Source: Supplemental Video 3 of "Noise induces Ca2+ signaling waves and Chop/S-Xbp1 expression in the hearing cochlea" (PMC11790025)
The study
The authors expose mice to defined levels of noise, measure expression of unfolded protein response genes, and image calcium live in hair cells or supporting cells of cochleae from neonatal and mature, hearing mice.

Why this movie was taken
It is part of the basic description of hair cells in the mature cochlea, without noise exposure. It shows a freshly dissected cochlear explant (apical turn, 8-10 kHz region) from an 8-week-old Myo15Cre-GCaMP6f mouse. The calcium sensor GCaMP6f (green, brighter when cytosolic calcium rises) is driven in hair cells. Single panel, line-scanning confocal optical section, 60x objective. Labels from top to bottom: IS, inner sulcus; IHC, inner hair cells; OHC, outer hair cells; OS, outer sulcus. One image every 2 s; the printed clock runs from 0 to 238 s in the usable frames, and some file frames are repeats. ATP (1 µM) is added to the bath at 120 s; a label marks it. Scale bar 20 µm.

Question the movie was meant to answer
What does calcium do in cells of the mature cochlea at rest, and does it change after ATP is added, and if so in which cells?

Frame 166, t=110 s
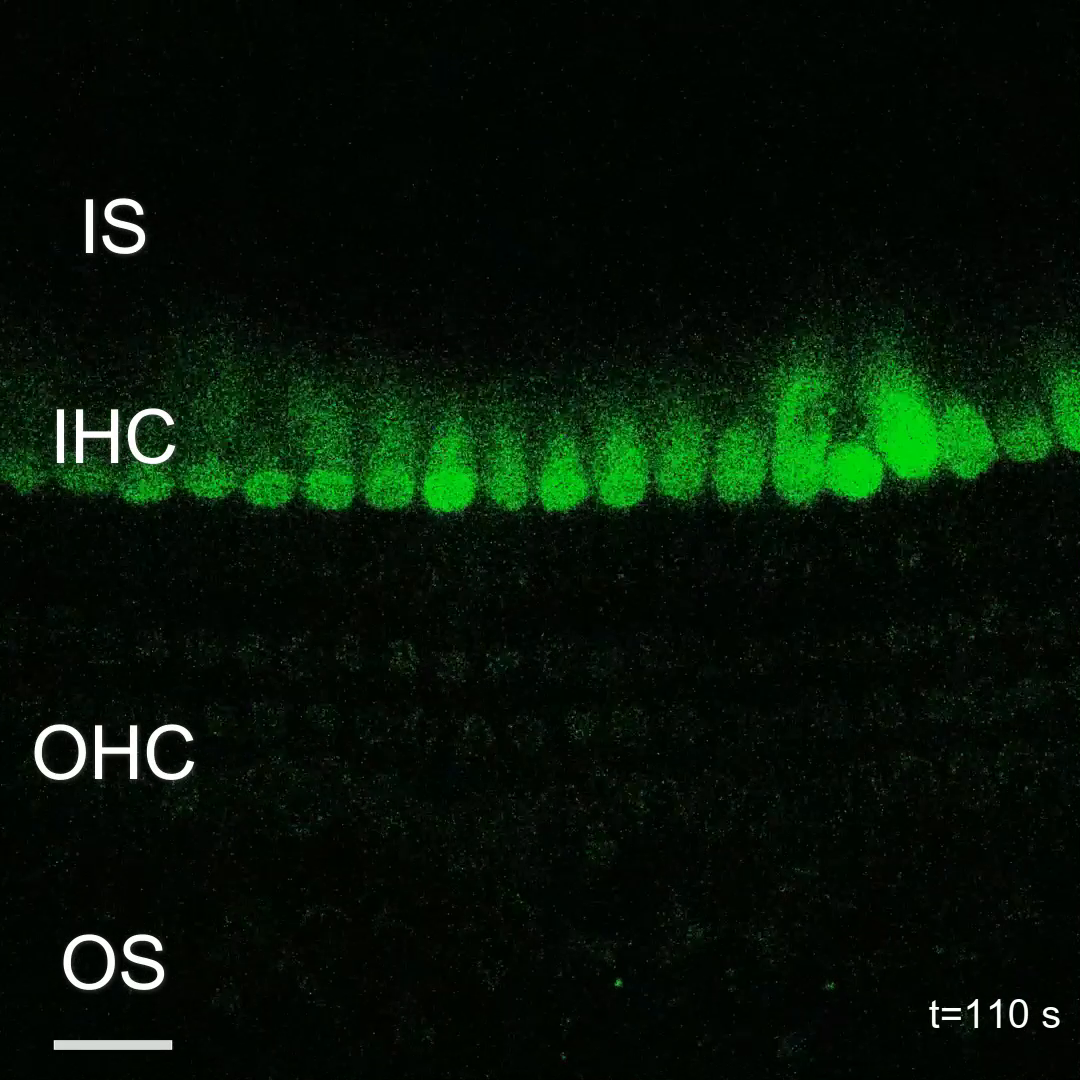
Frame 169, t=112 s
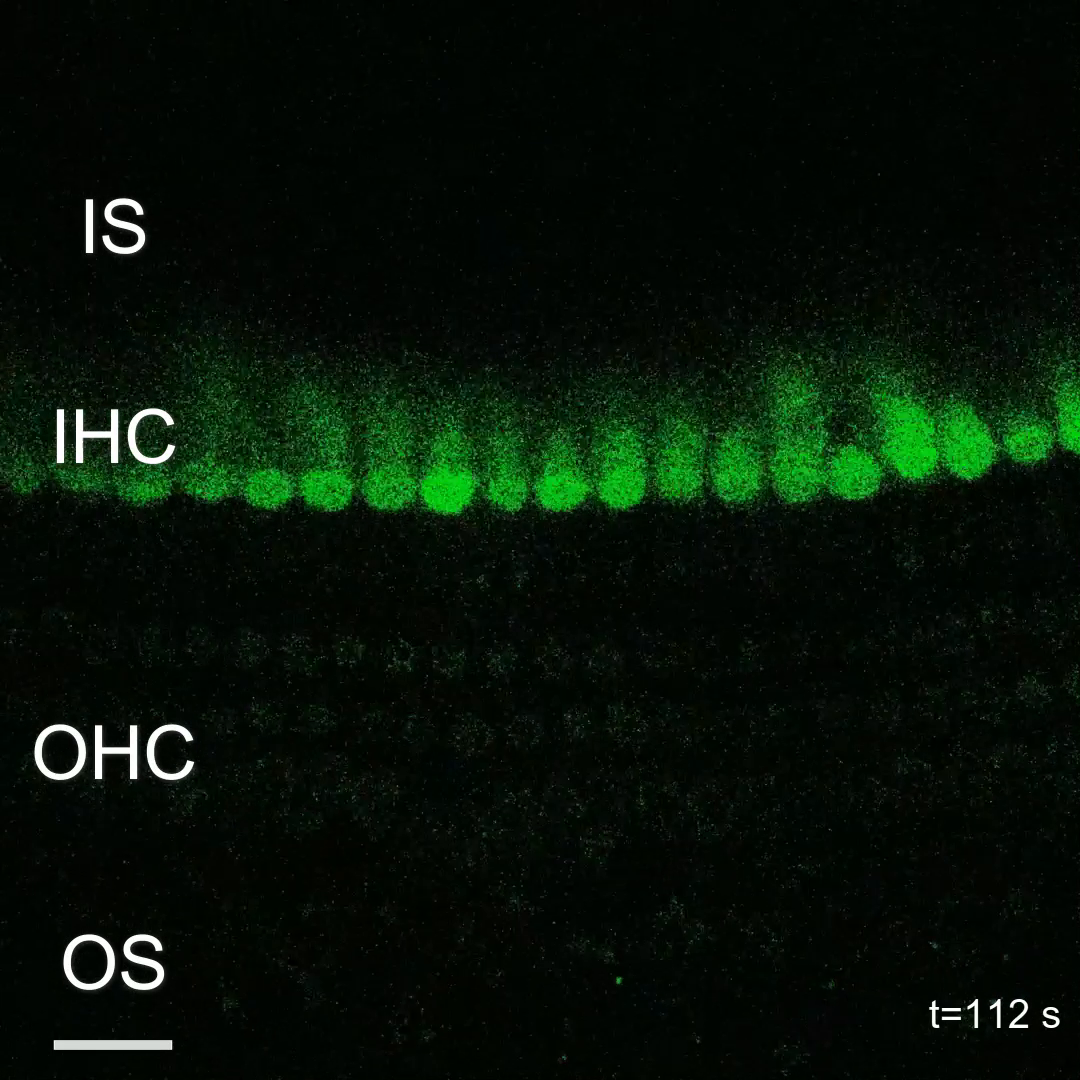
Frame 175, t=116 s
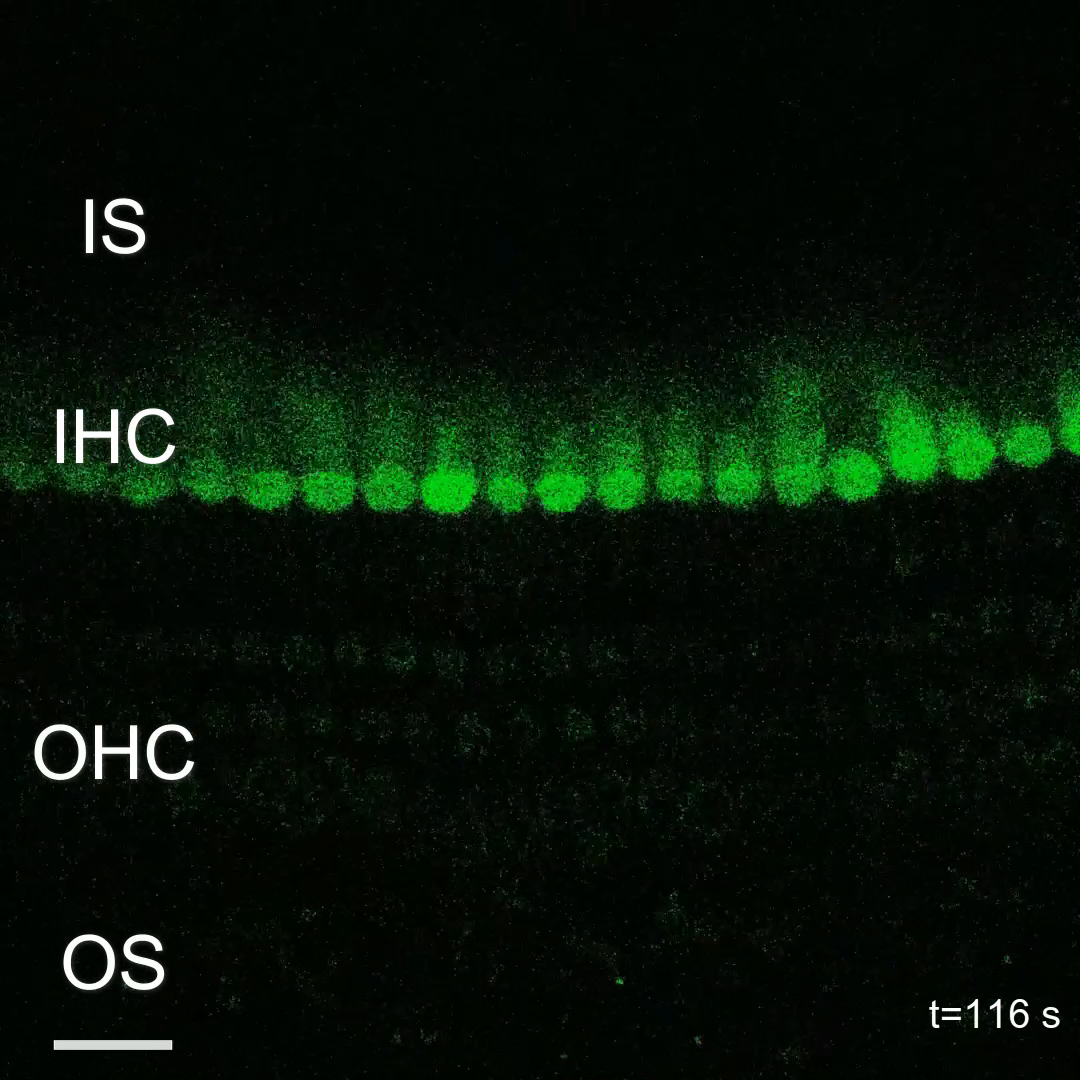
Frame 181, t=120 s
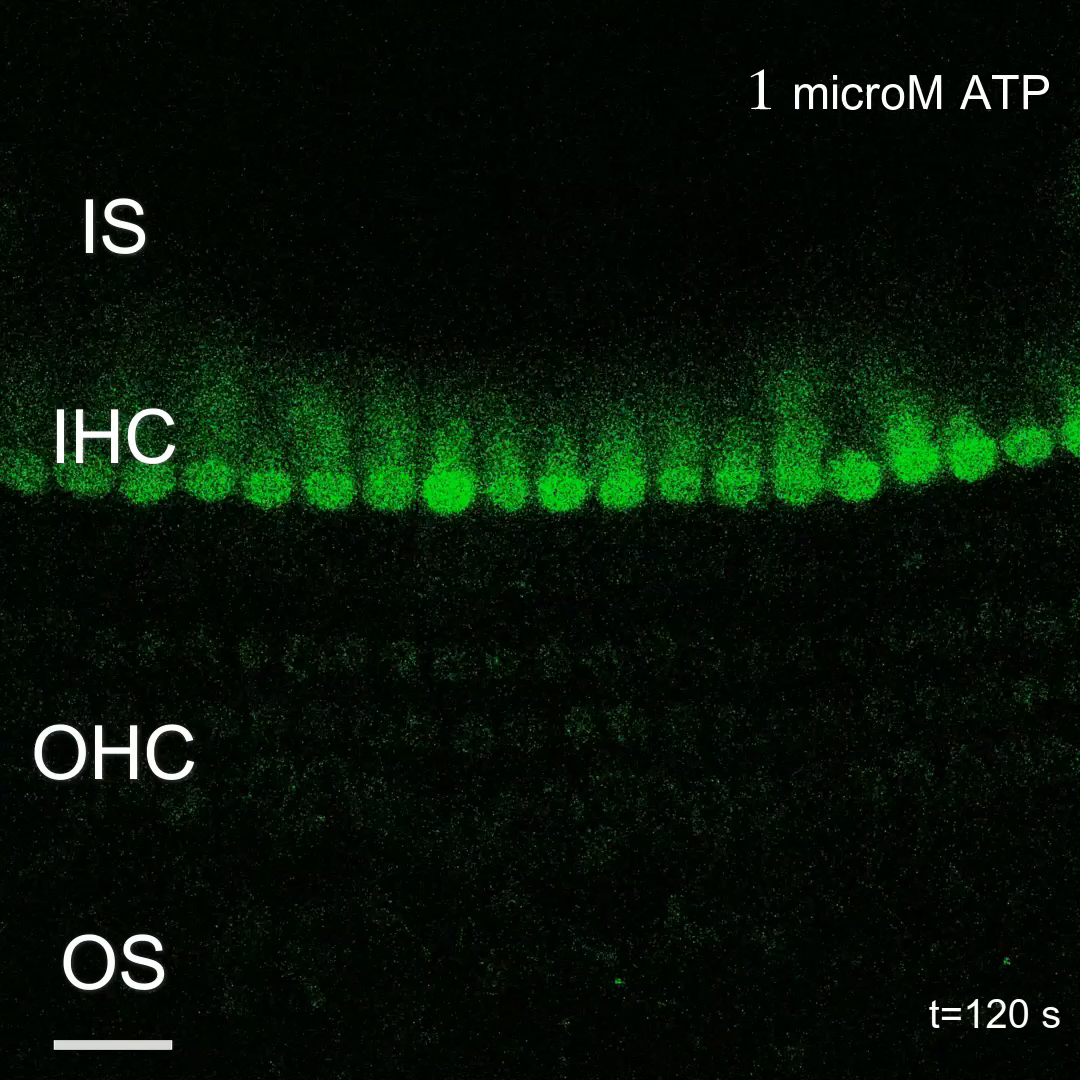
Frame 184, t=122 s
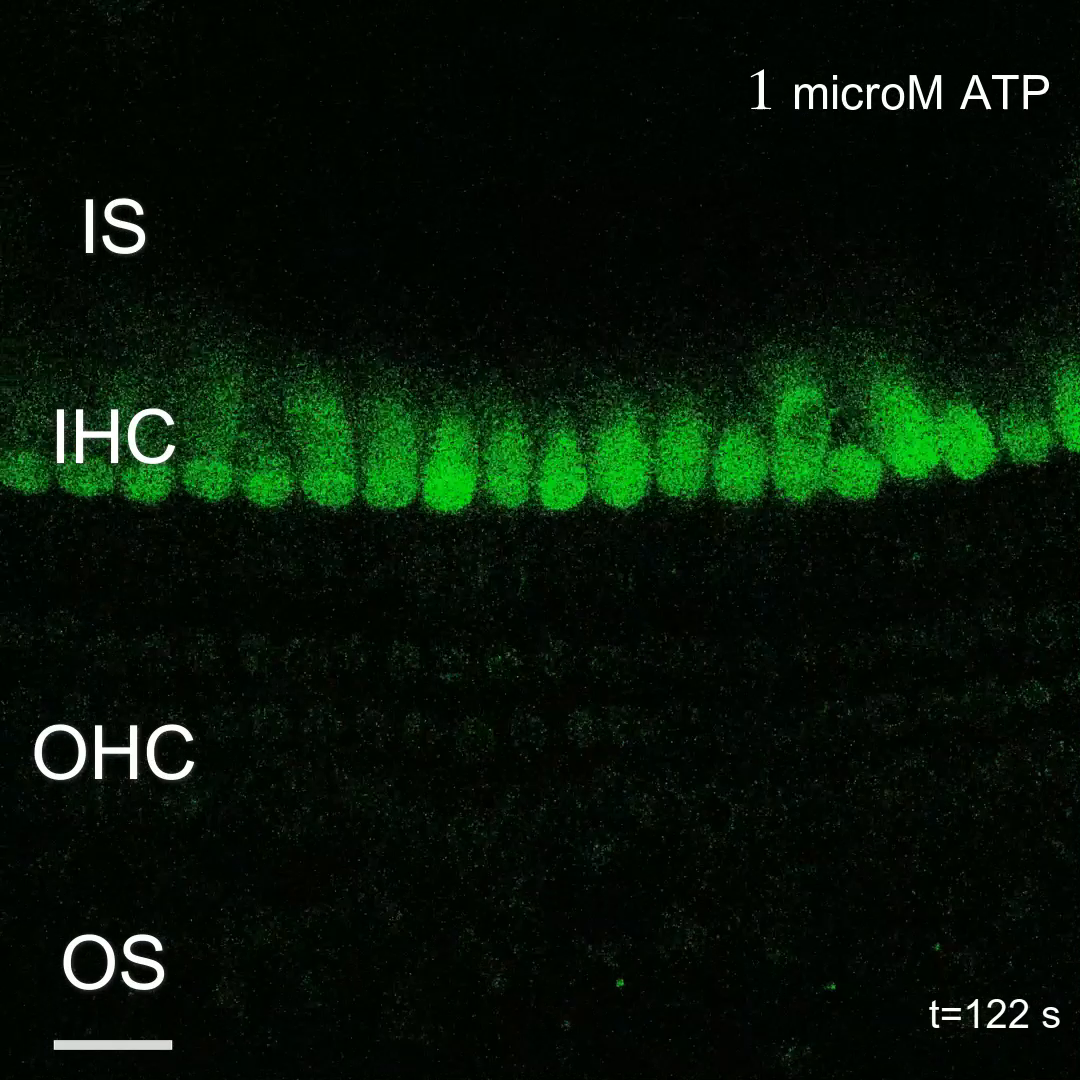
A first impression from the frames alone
Three neighbouring adult inner hair cells share a calcium transient of under 4 s, before ATP and as the tissue begins to slip. Seen: at 108 s the three cells are ordinary. At 110 s all three brighten strongly, two of them to near the display ceiling, while most other inner hair cells fade. At 112 s they are back at or below baseline. The section passes near the same level again at 122 s without a flash, so a changed optical section is a poor explanation. Known: adult inner hair cells are not expected to fire the large spontaneous calcium spikes of the prehearing cochlea. Inference: the onset of movement may have deflected these bundles or stretched these cells, opening transduction channels and then Cav1.3. The return movement gave no flash, which would fit a direction-sensitive bundle response, although speed, refractoriness or chance could explain that too. The three cells are also the most irregularly packed in the row, so local crowding, damage or a shared ATP source could make them a sensitive group.

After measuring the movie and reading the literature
Three neighbouring adult hair cells flash together once
In one image of a mouse cochlea mature enough to hear, three inner hair cells sitting side by side brightened together and were back to normal two seconds later, before any ATP was added, although the paper says this movie shows no spontaneous calcium events in hair cells.

What cannot be tested comes first: this is one event, in three of 16 measured inner hair cells, in one cochlea. The movie has no coupling test, channel block, calcium-insensitive reporter or supporting-cell label. The event is seen; its cause is not.

Mature inner hair cells are thought not to fire the large calcium spikes of the prehearing ear, and the source paper cites this movie as showing no spontaneous hair-cell transients. It contains one exception. At 110 s, ten seconds before the ATP label, three consecutive cells brighten by 17-27%, 11-17 times their own usual scatter, while the cells on either side change by +7% and -3%. Two approach the display ceiling, so the true rise is larger. Two seconds later no excess remains. No second event was found in 210 s.

The optical plane is an unlikely cause. The tissue starts to slip in this image, but by half a pixel, and similar planes at 108 and 122 s lack the brightening. Other regions barely change. ATP had not arrived: off-target cells at the edges of the field first respond at 120-124 s.

The best reason for three cells acting together is in print: about a third of adult mouse inner hair cells are fused into small coupled groups, and depolarising one brings calcium into all (PMC7316811). Age and preparation match, and borders within the trio are faint. But an equally close neighbour stayed silent, resting fluctuations are uncorrelated (weak test), and adult gerbil inner hair cells showed no dye recovery after bleaching. I put coupling at about 42%.

The strongest rival is an unlabelled supporting-cell signal, through potassium or concentrated ATP. Adult supporting cells do show brief transients, spreading about 35 um, close to the trio's width, and the gaps and faint tissue above the trio also brightened, though blur could do that. Local shear on three bundles is another. The onset of motion is a single coincidence: the return slip at 120-124 s gave nothing, and a larger slip in the noise-exposed Video 6 showed no flash, though one blurred image there would hide a weak one.

The event is real and contradicts a sentence of the paper. It is probably a known kind of coupling seen in a new way, but the mechanism is open. Bleaching or dye-filling one cell of such a trio, with supporting cells labelled and displacement controlled, would decide it.

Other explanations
1) Supporting-cell wave or local ATP/potassium release driving the three, about 25%. For: unexposed adult supporting cells do have transients; Figures 5-6 give a median decay near 2 s and wave spread near 35 um, close to this trio's roughly 30 um; the gaps and the tissue above the trio also brighten; small bright specks lie beside these cells. Against: bath 1 uM ATP does not excite adult IHCs, though local ATP could be stronger; the signal is in hair-cell GCaMP; supporting cells are unlabelled, so this cannot be seen. 2) Independent deflection of three neighbouring bundles by local shear, about 18%. For: first image of motion. Against: flanking cells do not grade down; the return slip at 120-124 s and the larger slip in Video 6 gave no flash (weak where blurred). Direction, speed and noise damage could explain these. 3) Change of optical plane or brightness artefact, about 6%. For: drift starts in this image. Against: 0.5 px shift; matching planes (108, 122 s) do not show it; rise confined to x 760-945. 4) Early bath ATP, about 2%: off-target inner-sulcus and right-edge cells are flat through 118 s and first rise at 120-124 s. 5) Three independent events by chance: very unlikely, as no other IHC event was found in 210 s. The remainder is unknown.

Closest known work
PMC7316811 (opened in passages): mature mouse IHCs form mini-syncytia of 2-9 cells by membrane fusion; patch depolarisation of one gives presynaptic Ca2+ signals in all. Same: age range, apical turn, neighbouring IHCs acting together. New here: one unpatched, unstimulated, whole-cell event, with coupling unproven. PMC5154517 (opened in passages): adult gerbil explant, loud sound gives slow Ca2+ changes in IHCs, all alike within a preparation; no calcein recovery in bleached IHCs, which speaks against common coupling there. PMC6312409 (opened in passages): adult mouse supporting-cell waves and OHC-death waves; no shared IHC flash in the passages. PMC6077211, PMC6262317, PMC9929643, PMC11695946 (abstracts in search only): prehearing IHC calcium spikes, partly synchronised by supporting cells; different age.

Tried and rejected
Plane change (matched planes). Laser or gain step. Repeated or spliced frame (three copies of one distinct image, ordinary differences on both sides). Early bath ATP. Other flashes in this movie: none. Flash on motion in Video 6: none, detection weak in one blurred image. Correlated resting fluctuations: none, weak test. OHC phase-correlation shifts read zero because printed labels dominate; not used. My earlier statements of sharp cell-by-cell edges and of single-cell events in Video 2 are withdrawn.

